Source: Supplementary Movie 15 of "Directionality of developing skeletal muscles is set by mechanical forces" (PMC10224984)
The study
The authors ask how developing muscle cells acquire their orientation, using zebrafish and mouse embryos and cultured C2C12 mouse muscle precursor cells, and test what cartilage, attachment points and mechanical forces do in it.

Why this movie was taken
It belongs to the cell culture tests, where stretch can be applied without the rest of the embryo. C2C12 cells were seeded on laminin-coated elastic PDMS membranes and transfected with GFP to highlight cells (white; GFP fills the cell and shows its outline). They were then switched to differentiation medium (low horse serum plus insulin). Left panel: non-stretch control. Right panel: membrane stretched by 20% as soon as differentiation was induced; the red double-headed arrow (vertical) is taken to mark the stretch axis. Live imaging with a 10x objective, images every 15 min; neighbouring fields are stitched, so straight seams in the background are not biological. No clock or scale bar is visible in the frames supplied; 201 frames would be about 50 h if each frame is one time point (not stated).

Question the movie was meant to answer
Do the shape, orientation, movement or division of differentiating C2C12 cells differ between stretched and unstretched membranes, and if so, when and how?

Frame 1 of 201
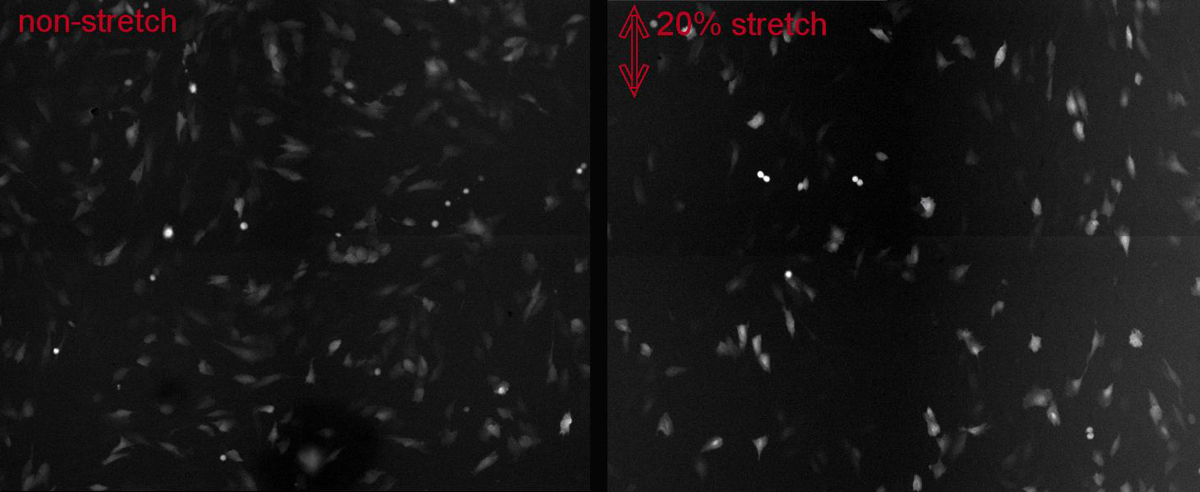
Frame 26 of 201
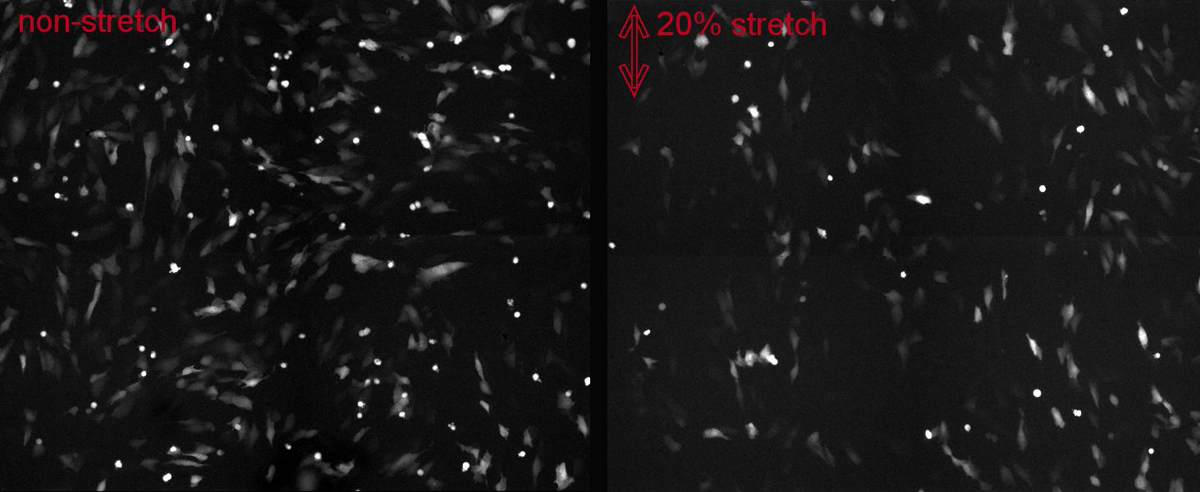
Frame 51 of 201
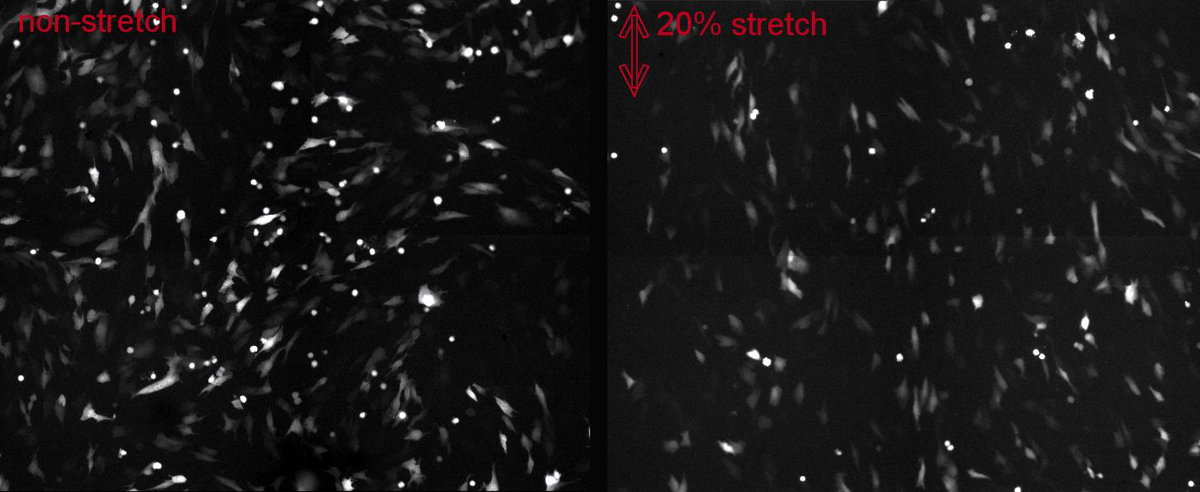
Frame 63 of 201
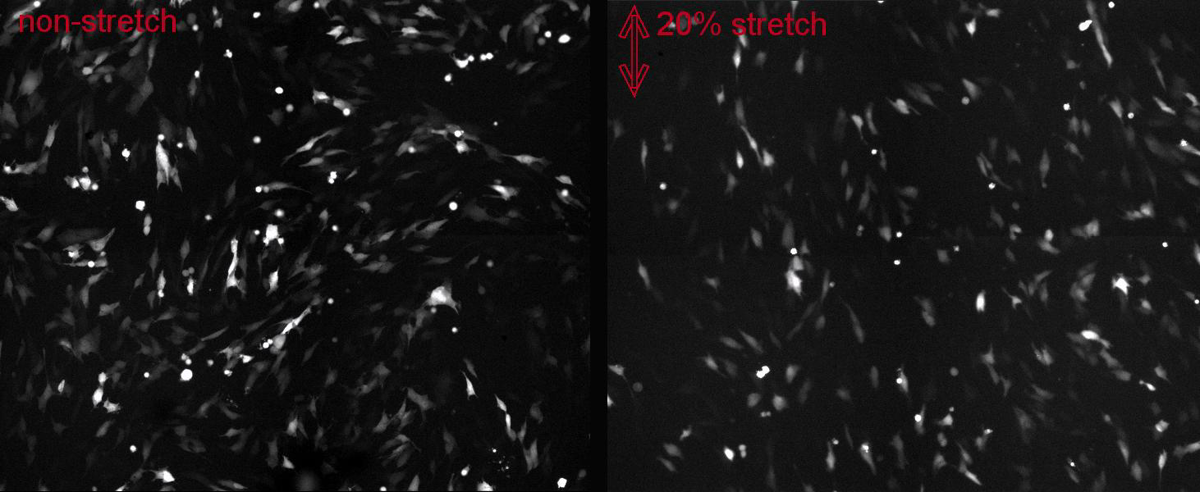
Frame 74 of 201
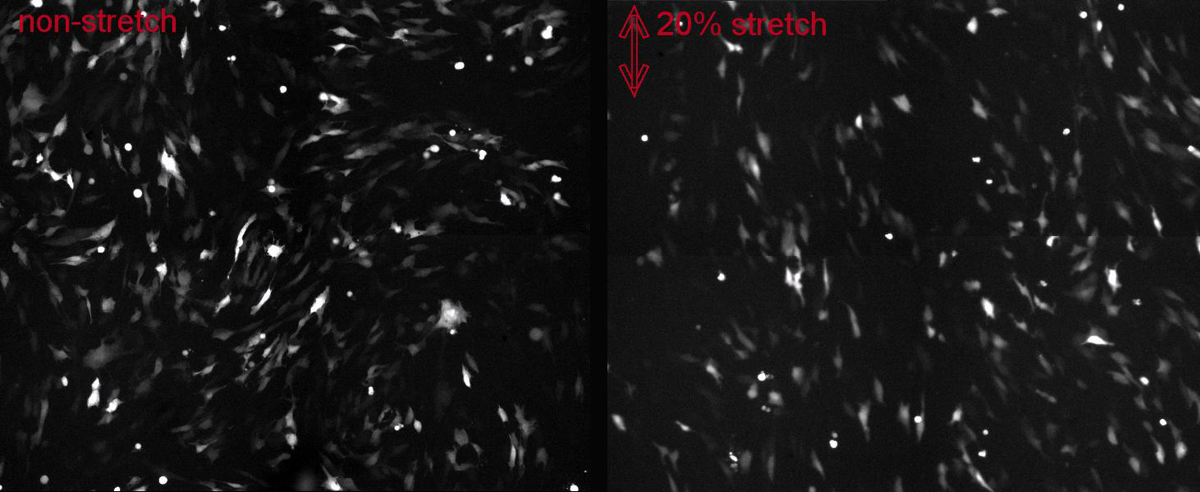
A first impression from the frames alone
The shared axis drifts away from the drawn stretch arrow and settles about 25 degrees off. The mean axis begins near the arrow, is 15-18 degrees off by frame 26 and about 25 degrees by frame 74, always leaning the same way. A wrongly drawn arrow cannot explain the drift. Candidates are shear or slow membrane relaxation, a preferred angle set by stress-fibre mechanics, cell chirality, or neighbour guidance that amplifies a local tilt. Later changes in which cells show GFP could contribute. The drift is measured; the cause is unknown.

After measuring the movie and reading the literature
Muscle cells' shared axis drifts from stretch arrow
On the one stretched membrane filmed, the muscle precursor cells' average direction moved from about 10 to about 25 degrees off the marked stretch direction over two days, most likely as cells turned to line up with their neighbours, and local directions in the one unstretched culture drifted the same way by a similar amount.

What could not be tested comes first: the true strain axis, because there are no beads, and whether the sign repeats, because there is one stretched and one unstretched field.

The first reader's measurement holds in 1 of 1 stretched field. The mean cell axis leans one way from the arrow and the lean grows: 10 degrees (CI 3-17) in frames 1-8, 15 by 20-30, 22 by 70-80, 25.6 (23.5-27.8) at the end. A spatial block bootstrap, which allows for neighbours being alike, still gives +13.2 (6.8-19.8), and a segmentation-free measure agrees. The start is soft: frame 1 alone is 2 plus or minus 9 degrees. The end is an average of regions between 11 and 35 degrees, and 3 of 12 stretched regions did not drift this way.

The unstretched panel drifts too. It has no shared axis, but 10 of 12 of its regions turned in the same sense, by 13.3 degrees (6.8-19.8) against 14.7 (5.9-21.5) with stretch. Its early local order is weak, and its tracked cells turned the other way mid-movie, so the shared sign may be chance. Still, the drift cannot be credited to stretch from this movie.

Cells measurably turn toward near neighbours in both panels: 3.5-4.8 degrees per 6 frames stretched, 5.1-5.4 unstretched. In the unstretched panel distant cells have no effect; in the stretched panel they do, so a field-wide strain cue remains mixed in. Turning toward the arrow was not detected. Early local axes predict late ones in both panels. I therefore favour, as inference, an early oblique bias amplified by neighbour alignment. The source of that bias is unknown.

Handedness is weaker than the matching drifts suggest. Tracked control cells show no positive bias; the stretched panel has a small late one (+0.55, sd 0.24). A bias of the needed size lies near the error. C2C12 tilt nearly vanishes on PDMS stripes, and the movie leans opposite to Fig 6f and S8a unless an image is mirrored. Whole-image rotation is excluded. Whether single cells rotate or new cells settle differently is unresolved.

The paper plots an oblique end point, "within 30 degrees oblique", peaking by eye near -15 in Fig 6c and 6g. It describes this movie as aligned along the stretch axis. Nematic ordering of C2C12 is known. The time course is what is left as new.

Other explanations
1. Cell handedness, about 13%. For: same-sign local drift in both panels; residual +0.55 (sd 0.24) late stretched; C2C12 handedness is published. Against: control bias is not positive (-0.46, sd 0.74; -0.26, sd 0.34) and tracked control cells turned clockwise mid-movie; published tilt is near zero on PDMS; Fig 6f and S8a lean clockwise from the arrow, the movie counter-clockwise, unless one is mirrored. Sensitivity: an injected bias of 0.5-1 deg per 6 frames was recovered, but that is about the error size, so it is not excluded.
2. Tilted, uneven or changing strain, about 22%. For: stretcher screw on one side (Fig 6a), "incrementally stretched", graded angle, distant-cell effect only in the stretched panel. Against: control drifts as much; cell positions rotate only 2.7 deg, though crawling cells gauge strain poorly. Needs beads; cannot be run.
3. Preferred angle from stress-fibre mechanics, under 5%: mirror-paired angles expected; late histogram shows one sign.
4. Changing set of GFP cells, about 5%: appearing vs vanishing 17 vs 12 then 18 vs 22 deg, inconsistent; not excluded.
5. Misdrawn arrow or misaligned stage: may explain part of the offset, not the drift.

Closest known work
- PMC10019763 (opened at passages), nearest for mechanism: C2C12 on fibronectin glass self-organise after confluence into a nematic with domains and annihilating defects. Same cells and ordering; no stretch, no drift from an imposed axis.
- PMC10224984 (source, opened): same oblique lean at end points; no time course.
- PMC12677580 (opened): C2C12 on rectangles tilt clockwise, mean -8.5 deg; pattern edge, no stretch.
- PMC6190404 (opened): C2C12 tilt one way on glass stripes; PDMS means only -0.5 to -3.6 deg.
- PMC10942803 (opened): C2C12 counter-clockwise on rings, reversed by latrunculin A.
- PMC11428666 and PMC13594122 (abstract openings only): static strain on C2C12 in filament scaffolds; primary myoblasts as an evolving active nematic.
Left as new: the time course of a statically stretched C2C12 field moving from about 10 to 25 deg off the arrow, with matching local drift unstretched. Not found in 7 searches (a check was on strain chambers).

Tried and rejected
- Camera or membrane rotation as cause: rejected by optical flow with a positive control.
- More cells later in tilted regions: rejected, since equal-area regional means drift too.
- Seams and label: masked, drift persists.
- Within-cell rotation: underpowered, evidence for neither side.
- Handed turning bias: error about as large as the effect sought.
- Automatic division detector: many false hits in its gallery (even label text), angles discarded.
- Failed runs: segmentation and phase correlation, replaced by checks.

